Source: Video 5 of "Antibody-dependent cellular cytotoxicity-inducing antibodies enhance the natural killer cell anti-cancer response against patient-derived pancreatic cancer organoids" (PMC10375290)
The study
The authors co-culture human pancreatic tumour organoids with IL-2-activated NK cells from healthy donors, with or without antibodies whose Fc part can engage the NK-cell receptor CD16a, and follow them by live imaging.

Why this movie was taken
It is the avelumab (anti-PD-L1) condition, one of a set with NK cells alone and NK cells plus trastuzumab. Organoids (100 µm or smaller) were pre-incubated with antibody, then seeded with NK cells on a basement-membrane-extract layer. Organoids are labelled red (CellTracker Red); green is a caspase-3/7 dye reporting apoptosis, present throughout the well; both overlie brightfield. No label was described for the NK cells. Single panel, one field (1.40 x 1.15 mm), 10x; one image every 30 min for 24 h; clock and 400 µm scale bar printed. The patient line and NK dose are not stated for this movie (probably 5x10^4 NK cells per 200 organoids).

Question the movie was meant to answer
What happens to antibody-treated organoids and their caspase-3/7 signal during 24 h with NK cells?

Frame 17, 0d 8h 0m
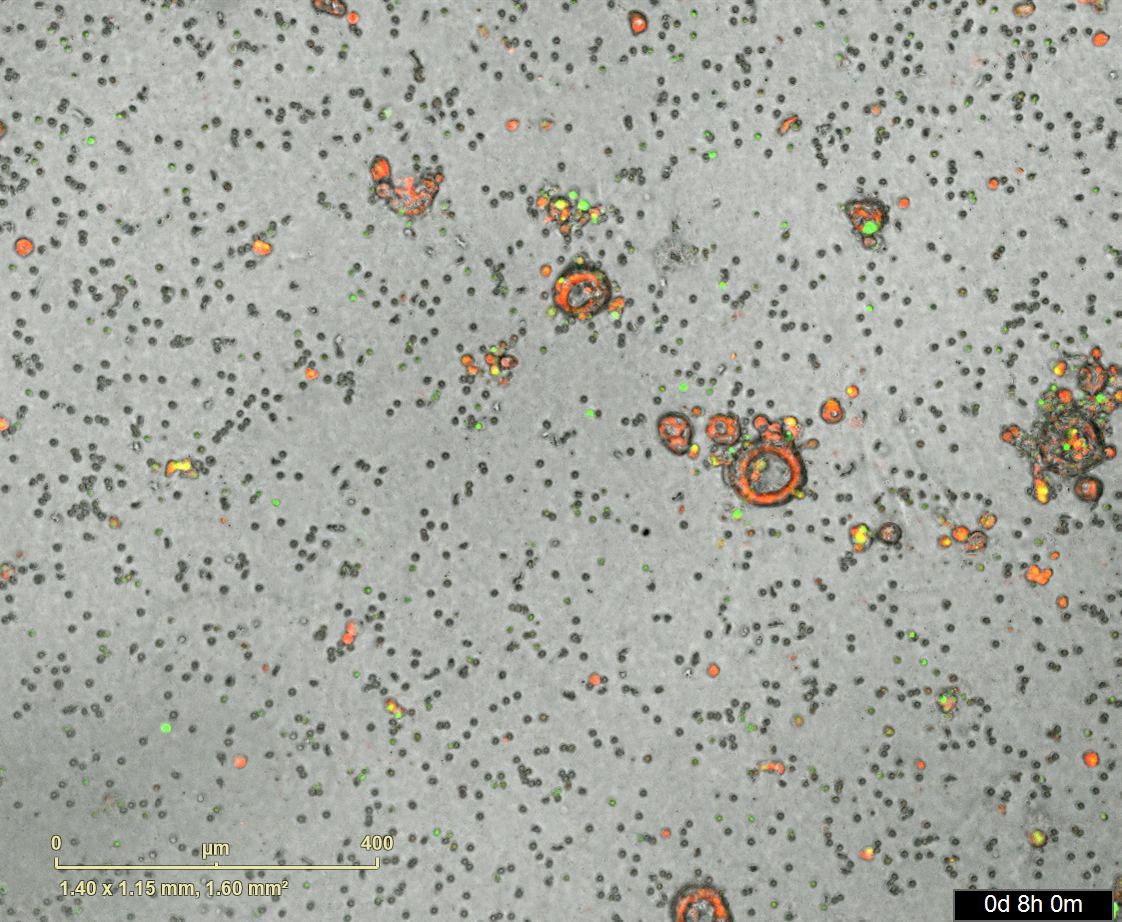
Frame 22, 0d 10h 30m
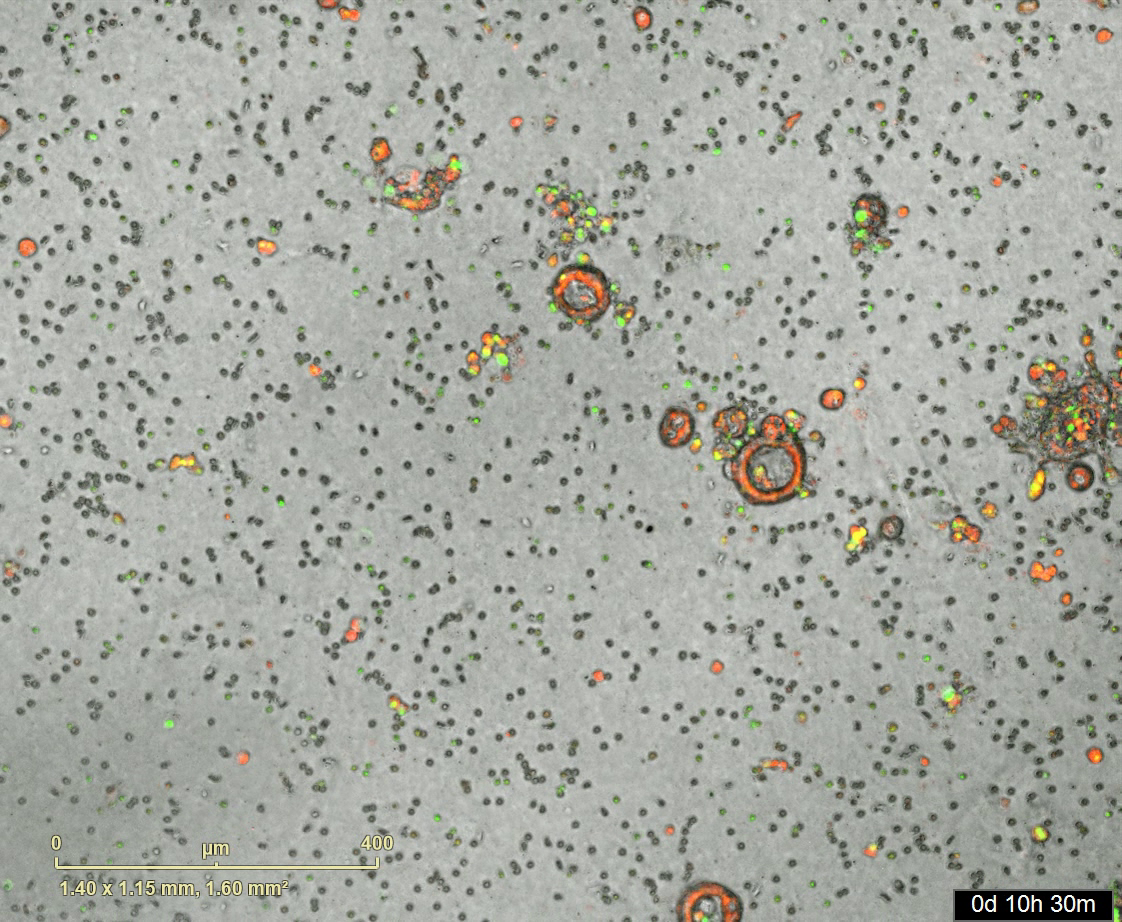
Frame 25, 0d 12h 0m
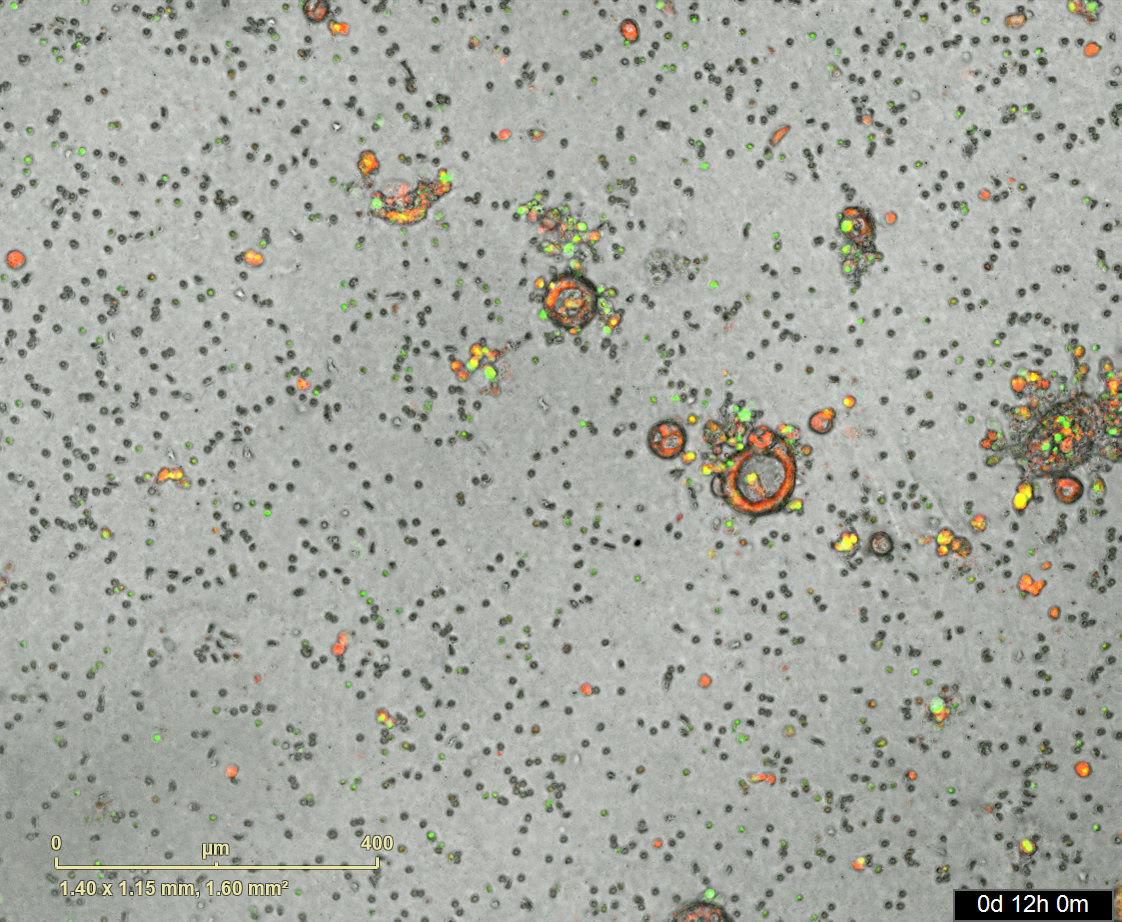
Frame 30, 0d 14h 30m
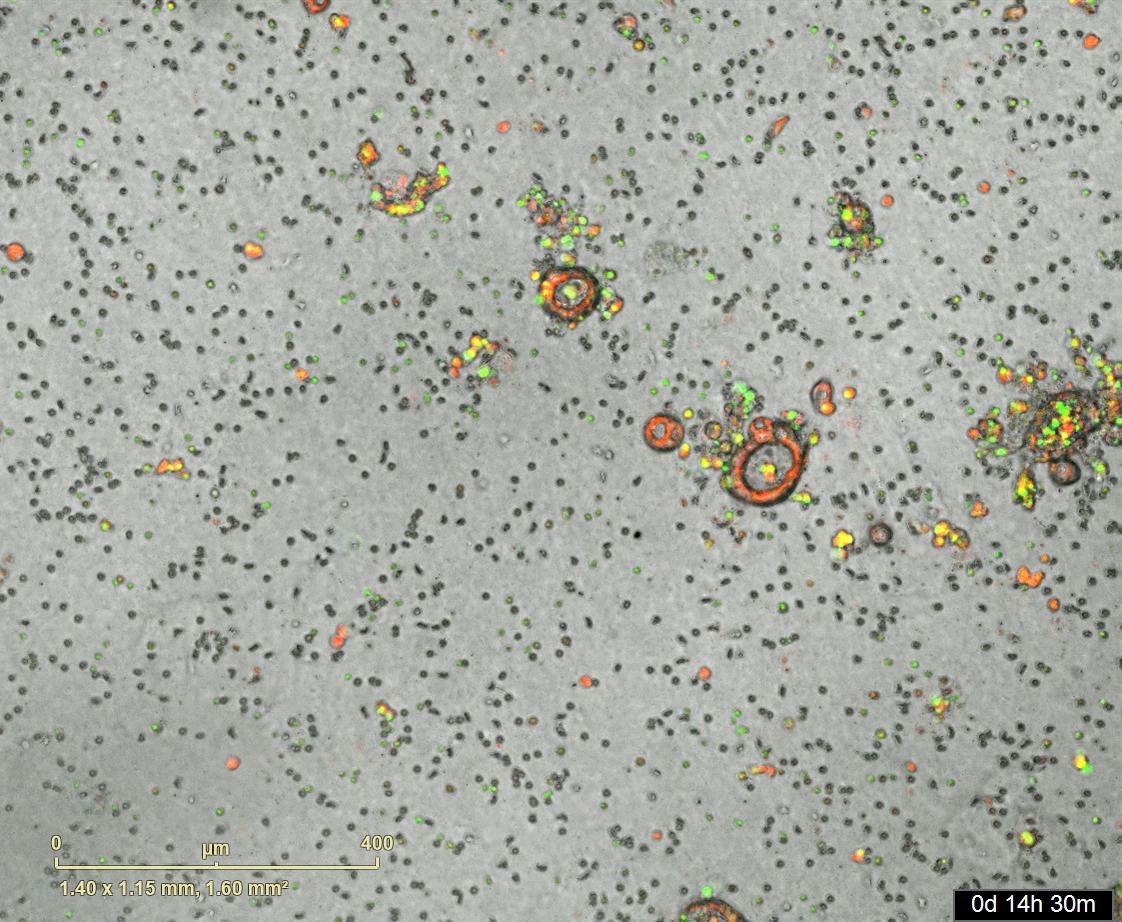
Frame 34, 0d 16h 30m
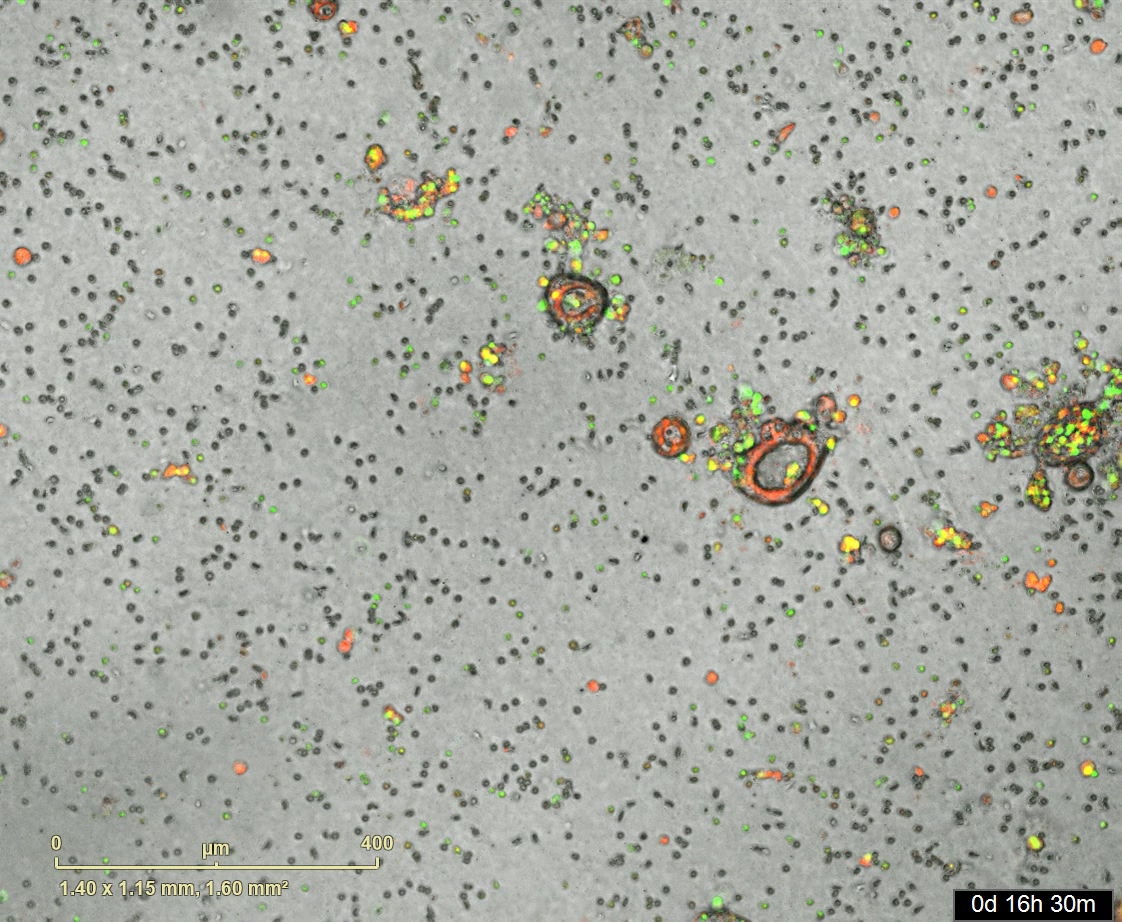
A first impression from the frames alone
A dismantled, apoptotic organoid closes again into a smooth rim around its dead cells. Seen: this organoid becomes a ragged mass with a spiky fringe by 8h-12h, draws back to an oval outline around 14h30-17h, and ends with a smooth dark rim around a compact, intensely caspase-positive core. The rim carries little tracker. Established: surviving epithelial cells can close around or expel dying neighbours and re-form a boundary. Inference: a surviving minority may rebuild an epithelium with the dead cells inside, so whole-organoid caspase area would score as killed something that could regrow. A shell of NK cells or a passive contraction of dead tissue would look similar.

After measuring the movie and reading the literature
Attacked tumour organoid regains edge around dying cells
One tumour organoid attacked by natural killer cells plus antibody lost its clear edge for several hours and ended with a smooth wall around dying cells; the wall is probably surviving tumour cells, but whether they were alive, and whether the wall was ever truly broken, was not tested.

What cannot be shown comes first. Nothing in these files tests whether the cells of the late rim are alive, whether they are tumour or NK cells, or whether this organoid regrew. The one repeat measurement, in Video 6, did not show the weakening and return.

What is seen, in one organoid: it begins with a sharp dark outline, becomes ragged between about 8 and 14 h, and ends with a smooth wall around a caspase-positive core. The fraction of a fitted outline with a clear dark step was 0.94-1.00 at 2-4 h, 0.47 at 11 h, 0.83 at 16 h and 0.97 at 24 h. A touching cyst stayed at 0.86-0.97 through the ragged period, so defocus does not explain it. Yet only frame 23 fell within the range of random positions; the other weak frames scored 0.56-0.69, above it. Rim darkness never vanished, and pieces of edge persisted. 'Dismantled' is therefore too strong. At 24 h caspase filled 42% of the core and 3% of the outer shell, although the shell reached 12% at frame 39.

What is inferred: the late wall is continuous and resembles the intact cyst's wall, and while ragged its lower edge formed taut arcs between spikes before the body rounded up. This suggests contractile, living epithelium drawing in around dead cells. Compaction of dead tissue and a coat of unlabelled NK cells remain possible. Loss of tracker from the rim says nothing, since it preceded the ragged phase.

Video 6 (trastuzumab) holds an organoid with the same end state whose outline stayed at 0.83-1.00 except for one frame. So a walled, caspase-filled organoid can arise without dismantling, and I favour a wall stretched or hidden over one destroyed and rebuilt. Milder walled organoids with caspase inside appear in Videos 3 and 4 by eye.

The main biological point is already in the source. Its text says surviving organoids keep expanding, and Supplementary Figure 2 shows an organoid with a dark rim and apoptotic core at 24 h growing into a large cyst by 48 h. Figure 4D shows similar walled organoids. What remains new is a time course in one avelumab-treated organoid. Because scoring averages caspase over whole-organoid masks, a live wall around dead cells could read as heavy killing; this is an untested caution. Supplementary Figures 1 and 4 were not opened as images. A viability dye with epithelial and NK markers at 24 h, and imaging to 72 h, would decide it.

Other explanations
1) Wall never fully lost, only stretched or hidden by debris (about 45%, counted within the survivor reading). FOR: Video 6 ends the same way with its outline at 0.83-1.00 except 0.69 at frame 11; target rim darkness never vanished; most weak frames score above the null; edge segments persist. AGAINST: in frames 21-23 no separate wall can be followed around most of the organoid. 2) Wall breached and rebuilt (about 20%). FOR: frame 23 is at chance. AGAINST: one frame, one organoid, and the points above. 3) Passive compaction of dead tissue (about 20%). FOR: core caspase rises to 0.42 as the outline returns. AGAINST, by eye: disintegrated organoids in Video 6 remain loose clusters. 4) NK-cell shell (about 10%). FOR: NK cells are unlabelled and abundant. AGAINST, by eye: the rim is continuous, without cell-sized beads. 5) Focus or edge-of-frame artefact (about 5%): the adjacent cyst stays sharp during the dip, but scores also fall at frame 11 in the target (0.78) and cyst (0.77), so a brief focus change there is possible.

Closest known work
Nearest opened paper: PMC10375290 (the source). Same: NK attack, caspase-positive core within a dark rim at 24 h, later expansion of a survivor (Supplementary Figure 2). Different: no antibody named there, and no weakening and return of an outline described in the parts read. Left as new: the time course of one organoid under avelumab plus NK cells (n = 1). PMC8771540 (opened at keyword passages): T-cell-engager killing of colon cancer organoids with live caspase-3 imaging; no wall re-forming found in those passages. PMC9849137 (not opened): live tracking of engineered T cells with patient organoids. PMC9079111 (not opened): abstract mentions extruded dead cells inside intestinal organoid lumens.

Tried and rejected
Thresholding with opening merged organoid and debris. The first wide ellipse search printed no numbers and gave only pictures, with a misfit at frame 13. Brightness change and repeated frames rejected as causes; defocus rejected for frames 17-33 but not for frame 11. A tracker-poor rim as a sign of new cells rejected: tracker had left the shell by frame 9, and it looks dimmer by 24 h without NK cells too (by eye). 'Dismantled' rejected as too strong. Repetition in Video 6 tested and not found. Five literature searches found no closer report than the source; they match titles and abstracts only.

